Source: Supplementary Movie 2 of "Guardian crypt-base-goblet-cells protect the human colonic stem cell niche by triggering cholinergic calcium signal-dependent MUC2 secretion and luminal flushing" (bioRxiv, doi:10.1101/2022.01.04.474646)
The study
The authors use human colonic crypts and crypt-like organoids, grown in Matrigel from healthy mucosa of surgical patients, to study how cholinergic input, calcium signals and secretion of mucus and fluid are related at the crypt base, where stem cells and goblet cells sit side by side.

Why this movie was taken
To follow calcium at single-cell level during stimulation with carbachol (10 µM), an acetylcholine analogue. The caption says crypt; the matching figure says organoid. The tissue is loaded with Fluo-8, a dye that brightens when calcium rises, and imaged by confocal microscopy. Left: pseudocolour image of fluorescence relative to baseline (F/F0), apparently blue low to red high; no colour bar or cell-type marker is shown. Five numbered boxes mark measured regions. Right: Fluo-8/F0 of those regions plotted against time in seconds, traces numbered to match. The caption gives 55 s; the plotted traces end near 50 s. The moment of carbachol addition is not marked. No scale bar.

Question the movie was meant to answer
Does calcium change after carbachol, and if so where, when and how does it differ between regions?

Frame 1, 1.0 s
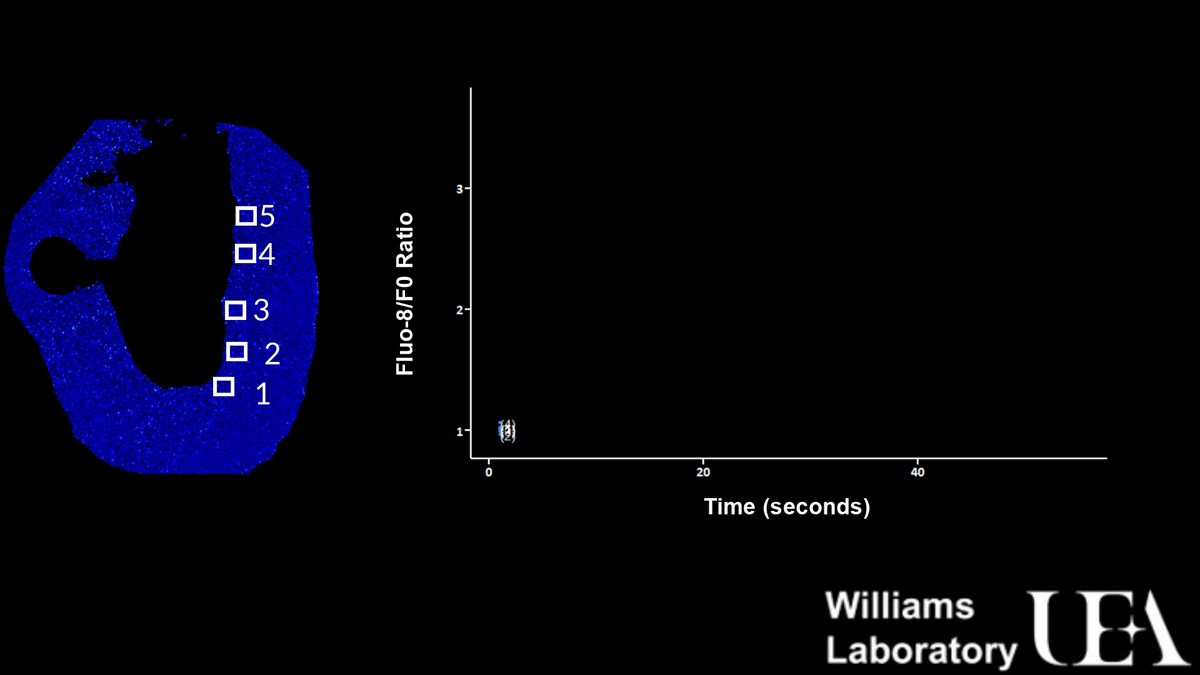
The tissue is a human colonic crypt or crypt-like organoid, a single layer of epithelial cells wrapped around a closed-ended lumen. At its base, stem cells that renew the lining sit beside goblet cells that store mucus. Acetylcholine from nerves or neighbouring cells normally acts on this epithelium; in other work on colonic crypts, muscarinic receptors, chiefly M3, activate Gq and phospholipase C, and the resulting IP3 signalling releases stored calcium. That calcium can trigger mucus exocytosis and drive chloride and fluid secretion. Carbachol resists breakdown by cholinesterase, so it imposes a sustained version of this input. The experiment asks which cells respond, in what order and how strongly.

For now the epithelium is at rest. Fluo-8 is uniformly low from the outer, basal side to the lumen, and all five regions, placed along the luminal edge from near the rounded base upward, cluster at a ratio of about 1. Because each is scaled to its own baseline, this shows no calcium rise yet, not equal resting calcium; the scattered bright points look like ratio noise. The lumen carries no signal, and the round pocket opening into it may be a side branch or a goblet cell's mucus store. No marker identifies the cells measured.

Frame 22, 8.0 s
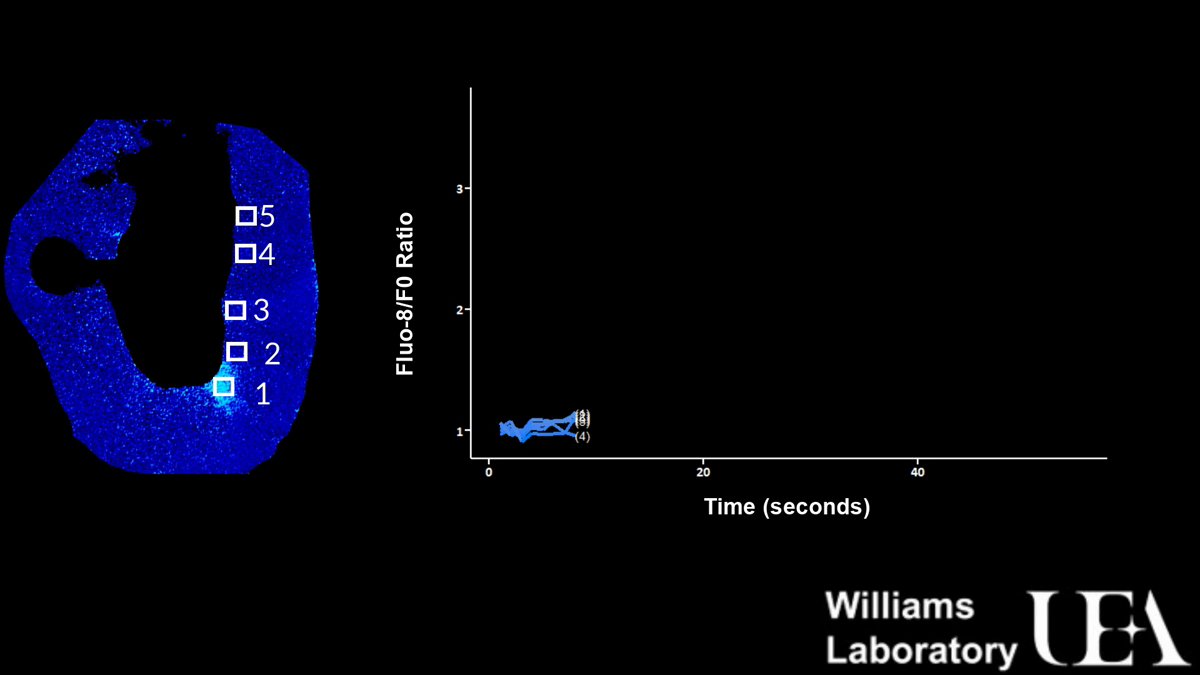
The first cell group to respond is at the crypt base. A calcium rise appears around region 1 by about 7 s and is stronger a second later, confined to the luminal (apical) end of the epithelium and fading toward the basal side. In other work on colonic crypts, muscarinic calcium signals also start at the apical pole of basal cells, although the receptors are largely basolateral. Probably IP3 diffuses through the cell and first opens a sensitive, receptor-rich calcium store near the apex, close to where mucus and fluid would be released.

A fainter rise may be starting across the lumen, by the mouth of the round pocket, and along part of the outer edge; both are too weak to call. Regions 2 to 5 remain near baseline. Region 1's trace is not clearly separated either, with the highest traces only about 1.1, so the plot may lag the image. Whether this cell is a stem or goblet cell is unknown.

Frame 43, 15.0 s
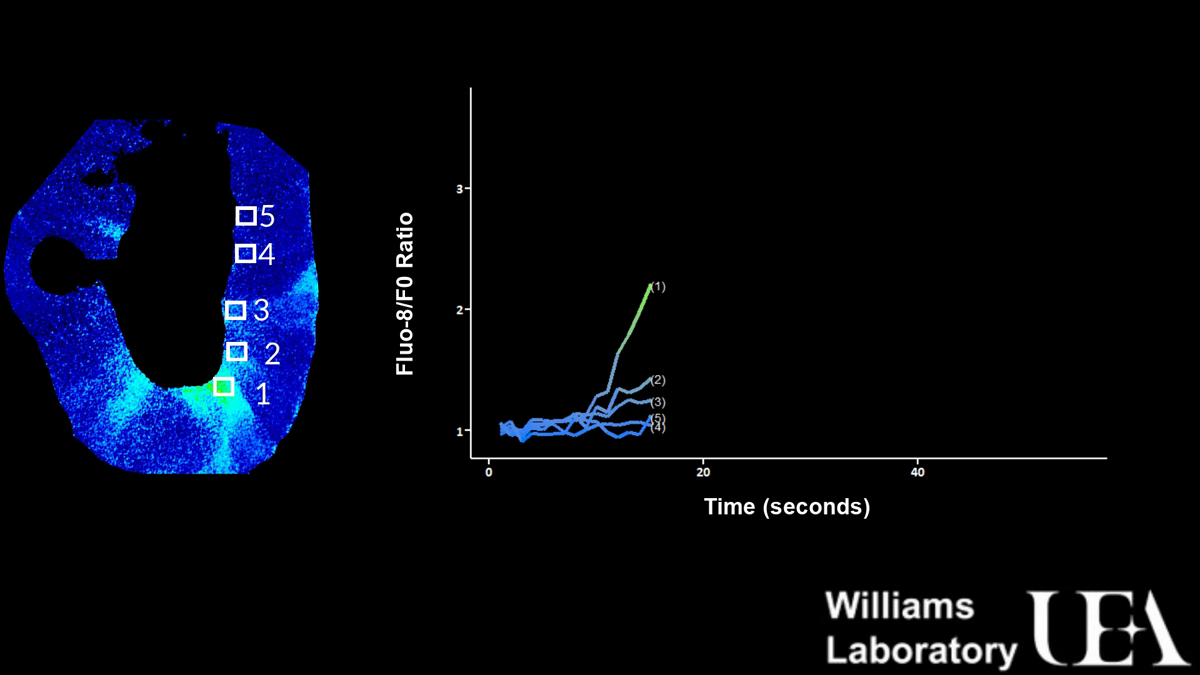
Calcium release at the crypt base is growing and spreading. Region 1's trace creeps to about 1.3 by 11 s and then climbs steeply to about 2.2, but the marked tissue itself is already well up by 8-9 s and then rises more gradually, so the plotted foot and surge may not be this cell's own time course. From the apex, the signal extends over about 5 s as a narrow streak to the basal edge, an apical-to-basal wave along what is probably one or a few tall cells. Calcium-induced opening of more IP3 receptors could carry it; in salivary acinar cells, receptors concentrated near the apex send calcium waves the same way (PMC12939591).

Along the lumen the response is graded: region 2 reaches about 1.4 and region 3 about 1.25, while 4 and 5 stay near baseline. IP3 or calcium passing through gap junctions could do this, but so could lower sensitivity higher up. Spread from one origin is not enough, because a second apical focus rises across the base from about 10 s, and the faint signal by the pocket mouth is now clear.

The outer-edge signal is also real. It grows inward from the basal side, so not every response here visibly starts apically; that cell's apex may lie out of plane.

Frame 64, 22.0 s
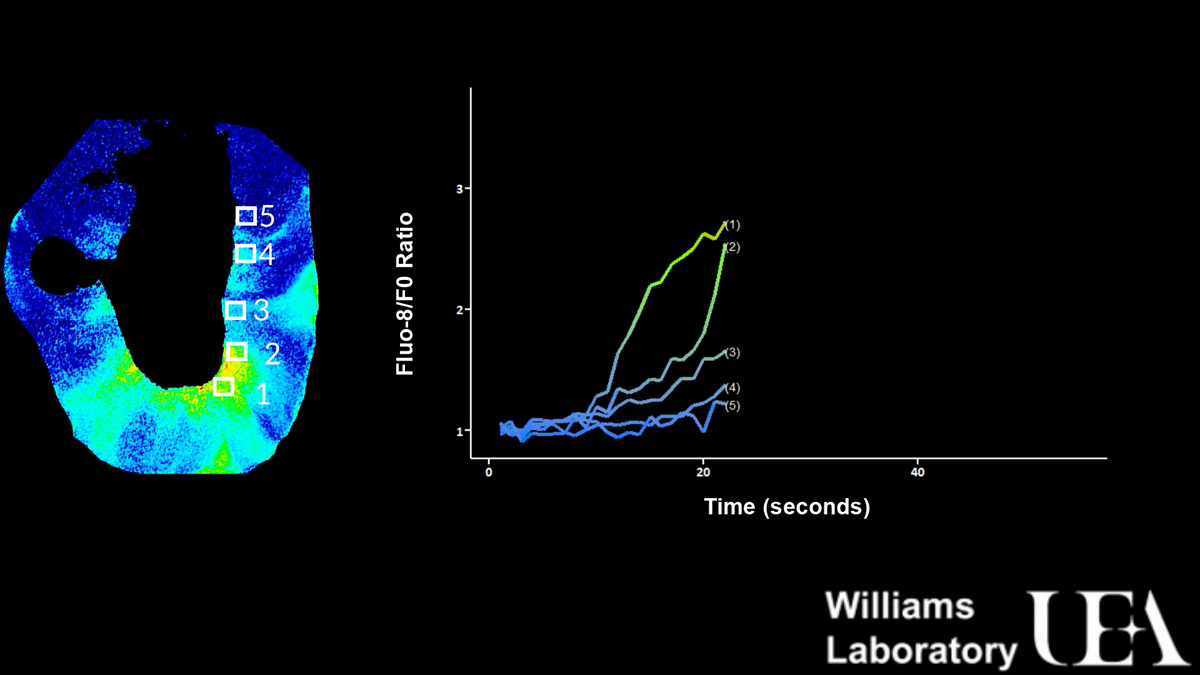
The base is now recruiting its neighbours, and region 2 shows the clearest sign of a local threshold. It creeps to about 1.65 by 19 s, then jumps to about 2.5 by 22 s, and the marked tissue accelerates with the trace. Its surge comes more than 10 s after calcium first rises beside region 1. That delay suggests IP3 or calcium building until local release becomes regenerative, whether supplied by a neighbour or made more slowly in place. Region 1's rise slows near 2.7, so calcium supply there is now only a little ahead of clearance.

The two apical foci join into a band around the luminal base, and the quiet patch beneath them shrinks as signal closes in. Region 3 reaches about 1.65, region 4 about 1.35 and region 5 only about 1.2, so the upper cells are delayed rather than silent.

Basal signals also strengthen: the outer-edge wedge extends toward the lumen, the streak's basal end brightens, and new patches appear higher up. Independent cell responses therefore probably accompany any spread from the base.

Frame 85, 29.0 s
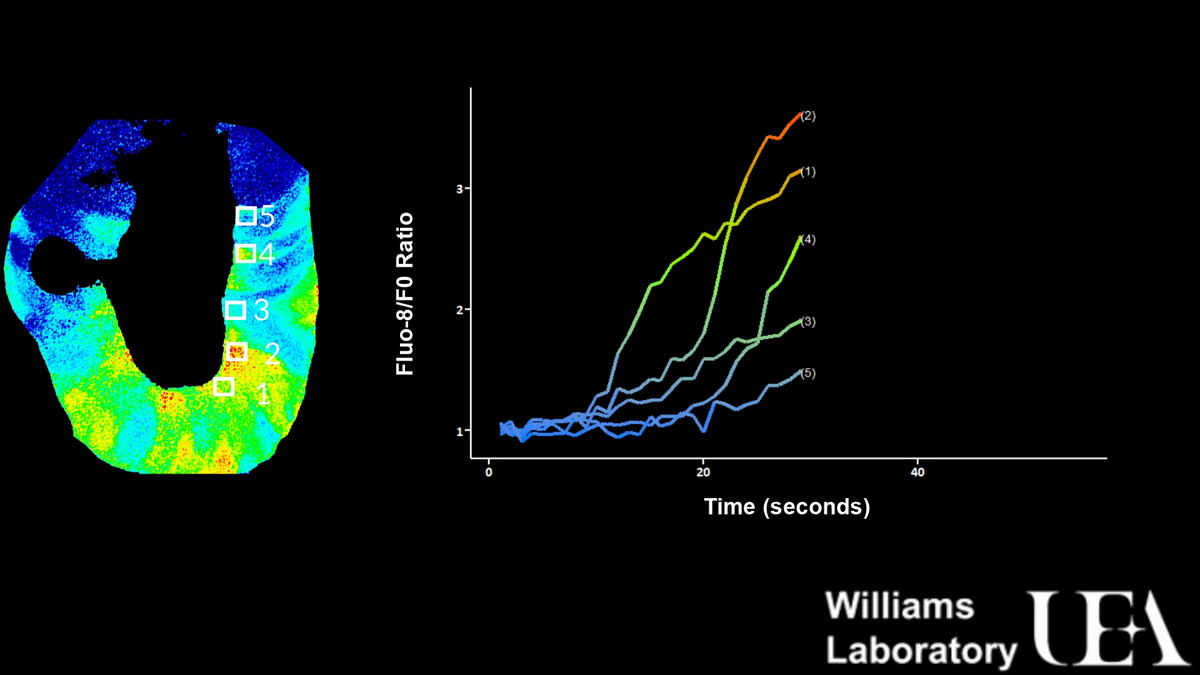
The crypt base is now responding through most of its depth, but the response does not advance as a simple wave from cell to cell. Region 4 surges from about 1.75 to 2.15 within a second near 26 s and reaches 2.6, overtaking region 3, which lies nearer the base yet only creeps to 1.9. Region 3's cell may be less sensitive, or may still be below the threshold for a regenerative release. A relay could still bypass it out of plane, but cell-specific sensitivity fits better, especially as responding and quieter bands alternate across the wall around region 4.

Region 2 overtakes region 1 and reaches about 3.6, so the first responder is not the strongest. Region 1 still climbs, to about 3.15: calcium supply there still exceeds removal.

Basal signals intensify and the quiet patch beneath the base narrows. Region 5 reaches only 1.5, and the uppermost epithelium stays near baseline, preserving the overall base-to-top gradient.

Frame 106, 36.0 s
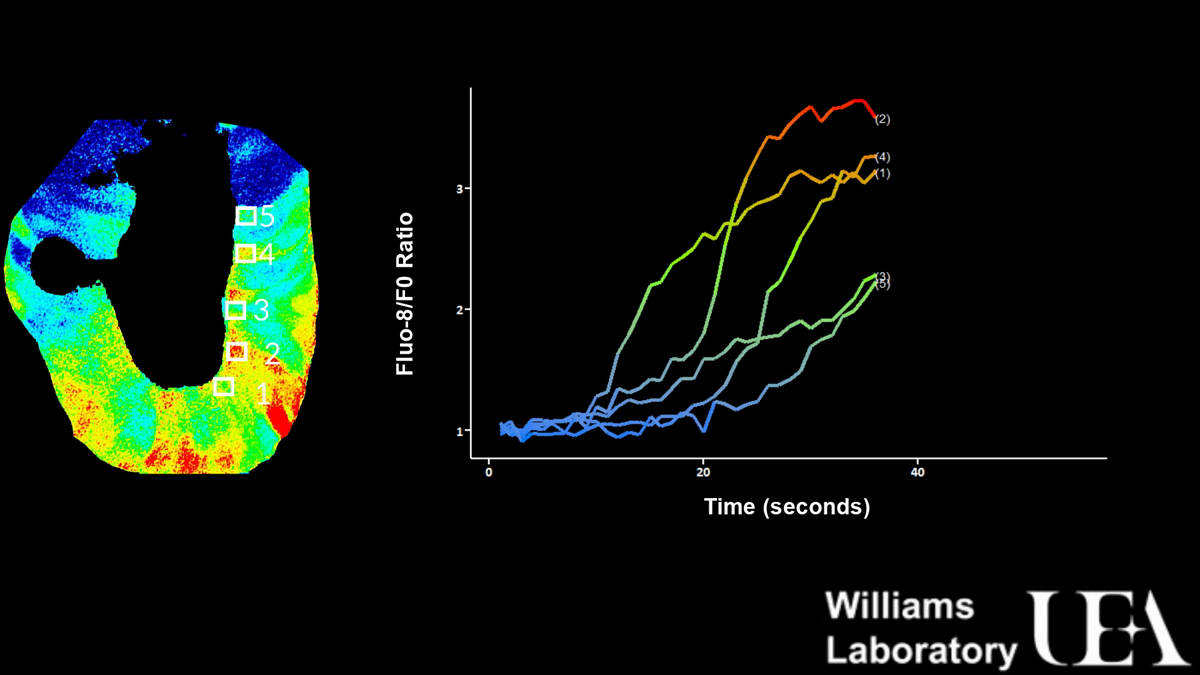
The first cells to respond have reached a sustained plateau while those higher up are still being recruited. Region 1 holds near 3.1 and region 2 near 3.6-3.7, so calcium supply and removal now roughly balance. Continued release, probably helped by store-operated entry as in other epithelia, could maintain this, although dye saturation could also flatten the traces.

The sharpest new luminal response is in an unnumbered cell just above region 3. Its apical end climbs from about region 3's level at 29-30 s to nearly region 2's by 36 s, while the tissue between it and region 4 stays much lower, so immediate neighbours differ strongly. Region 4 reaches about 3.25, passing region 1, and region 5 rises to 2.2. Region 3 stalls near 1.9 until about 32 s, then reaches 2.3; because it borders the surging cell, its trace may include some of that signal.

The strongest new rise is basal: a wedge at the outer edge near region 1 intensifies to the top of the scale by about 33-35 s, and the basal ends of cells beneath the lumen also strengthen. Calcium entry across the basal membrane or a separate cell type could explain this. The uppermost epithelium remains largely quiet.

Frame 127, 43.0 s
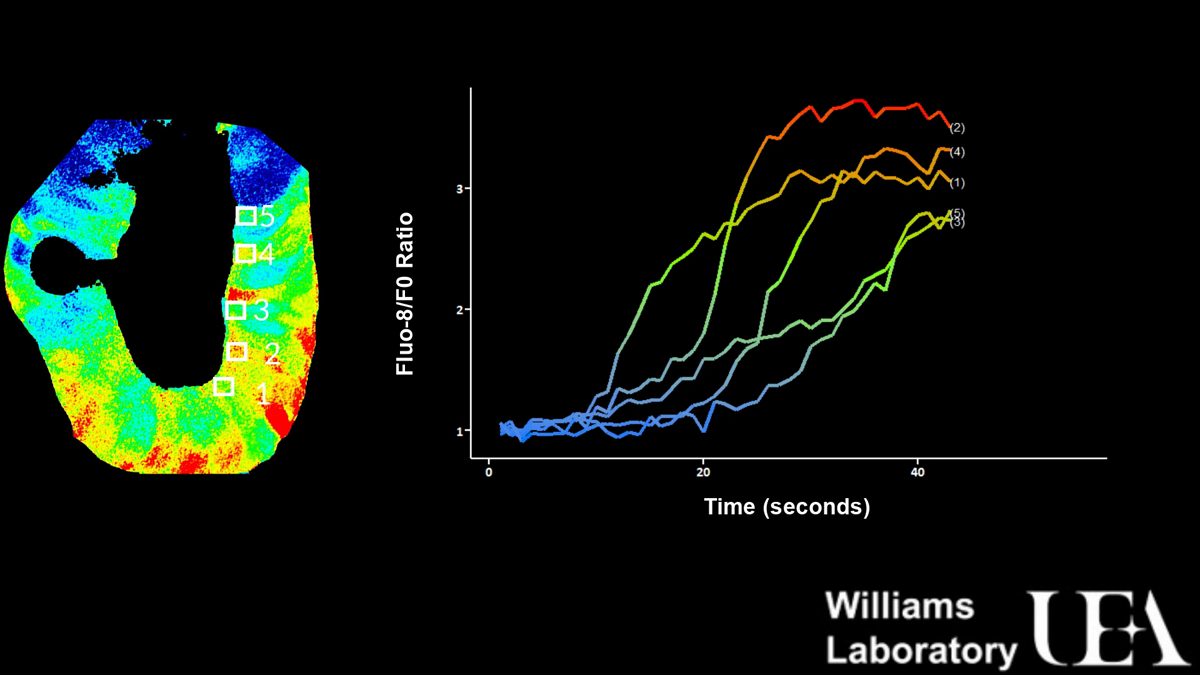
The late-responding regions are approaching plateaus while recruitment moves on to other cells. Regions 3 and 5 climb in the plot to about 2.75, region 5 from about 2.2 to 2.5 within a second near 38 s. The marked tissue shows no matching step, so this jump is weak evidence for regenerative release. Regions 1 and 4 stay near 3.1 and 3.1-3.3 and region 2 near 3.5-3.7, so sustained carbachol is probably still driving calcium supply against clearance. The unequal plateaus need not mean unequal calcium, because resting levels may differ and dye saturation remains possible.

The cell above region 3 now stays near the top of the scale at its apex, and its signal extends as a band toward the outer wall while the tissue between it and region 4 barely changes. This looks like another apical-to-basal wave confined to one or a few cells. Strong patches also appear up the outer wall from region 1 to about region 4's level, perhaps with local basal calcium entry.

The upper epithelium is no longer uniformly quiet. The opposite wall above the pocket is clearly raised and a weak luminal patch appears beyond region 5, although a sharply bounded area between that patch and region 5 stays near baseline. The base-to-top gradient persists with delayed upper responders.

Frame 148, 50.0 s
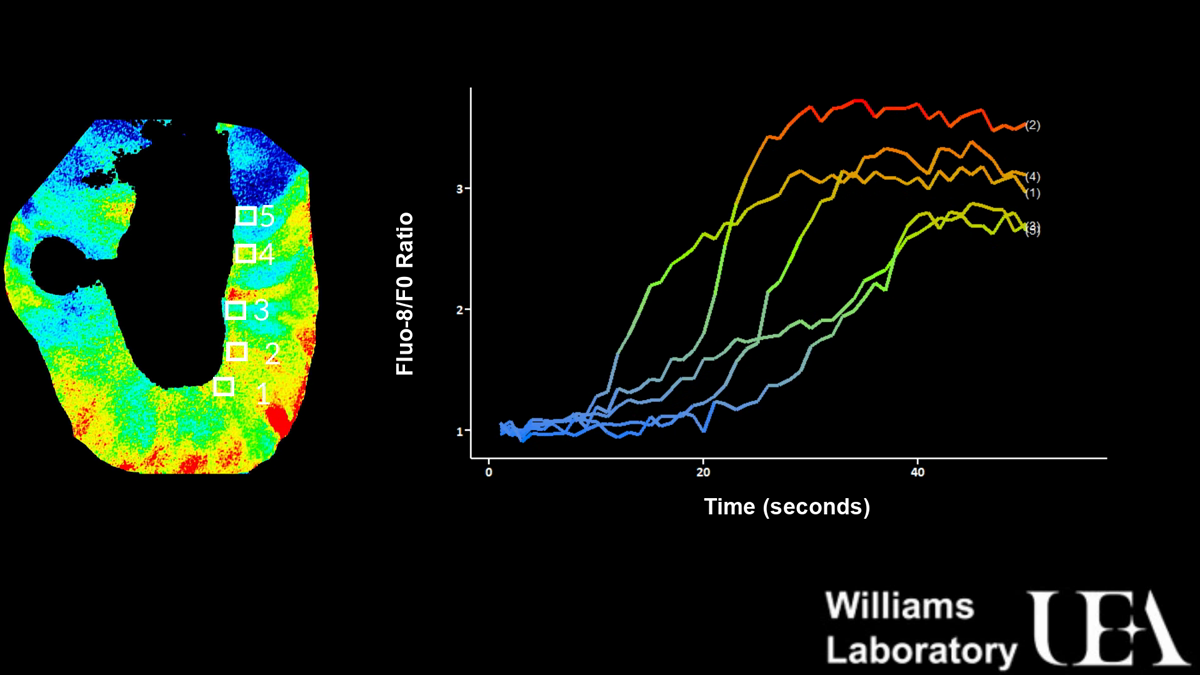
Calcium has stopped rising in all five measured regions, but the response is still moving up the epithelium. Around and above the pocket, the opposite wall keeps climbing; a luminal patch there passes from a weak signal to a level like that of regions 3 and 5. The weak luminal patch beyond region 5 also strengthens, as do the outer-wall cells near regions 4 and 5. Only the sharply bounded area just above region 5 stays near baseline. These late responders probably need longer to reach threshold, or receive signal or drug later.

The base, by contrast, is sagging slightly. Region 2 eases from about 3.65 to 3.5, the epithelium along and beneath the basal luminal edge dims slowly, and the strongest basal patches shrink while the wedge near region 1 persists. Region 1 stays near 3.0-3.1, regions 3 and 5 settle near 2.7, and region 4's fall from 3.4 to 3.1 is within its earlier swings. Because other cells rise at the same time, a loss of signal across the whole field is unlikely to be the main cause; pumps may be overtaking release as stores empty or receptors desensitise, though local bleaching or tissue movement remains possible.

No region returns to baseline or oscillates, which fits continued receptor drive. Whether this calcium releases mucus or fluid cannot be judged here, because neither is labelled.

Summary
The colonic epithelium converts a muscarinic signal into calcium rises that, in other work, drive mucus and fluid secretion through Gq, IP3 and store release. Here calcium is low and uniform at 1 s. Cells at the crypt base respond first: a luminal (apical) focus appears near region 1 by about 7 s and extends to the basal edge by 15 s. A second apical focus and separate basal signals show that one origin does not explain everything. Region 2 surges near 20 s and region 4 near 26 s, while regions 3 and 5 climb later. The foot and surge in region 2 probably reflect regenerative release; region 1's plotted surge trails the rise in its marked tissue, and region 5's late step has no counterpart there. From about 30 to 42 s the regions reach plateaus of roughly 2.7 to 3.7 times baseline. By 50 s the base sags slightly while the upper opposite wall and a luminal patch beyond region 5 are still rising; only one bounded area above region 5 stays near baseline.

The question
Yes: calcium rises in all five regions and stays high. It begins at the luminal edge of the base (8 and 15 s) and recruits upper cells over about 30 s (29 and 36 s), with recruitment continuing beyond the measured regions at the end (50 s). Region 1 leads, region 2 peaks highest, and region 4 overtakes region 3, so the base-to-top order is only approximate. The movie answers where and when clearly for this one sample, with some mismatch between traces and marked tissue. It only partly answers whether carbachol is the cause and cannot give true latency, because addition is unmarked and no vehicle or blocker is shown. The authors read the first responders as slender stem cells. No marker shows this here, but in their MUC2-mNEON movie an early rise at the base lies between outlined goblet cells.

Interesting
1. Region 4 surges before region 3, and the cell just above region 3 nearly matches region 2's peak while tissue beside it stays low. Neighbours may differ in receptors or stores, perhaps by cell type. The differences are clear, the cause uncertain. Stain the same cells afterwards for LGR5, MUC2 and M3, and block gap junctions to test for relay.

2. Basal signals begin at the outer edge by about 12-15 s and become strongest late, and the wedge near region 1 outlasts the others. Basal calcium entry or a distinct cell type could explain this. Location is clear, but out-of-plane cells or dye effects are possible. Image in three dimensions, remove external calcium or block Orai channels, and mark cell types.

3. A sharply bounded area above region 5 stays near baseline while the epithelium around it responds late. Receptor loss during differentiation is possible, but so is uneven drug access or dye loading; confidence is low. Record for longer, apply ATP and a calcium ionophore to test competence, vary carbachol dose, and co-perfuse a tracer to time its arrival.

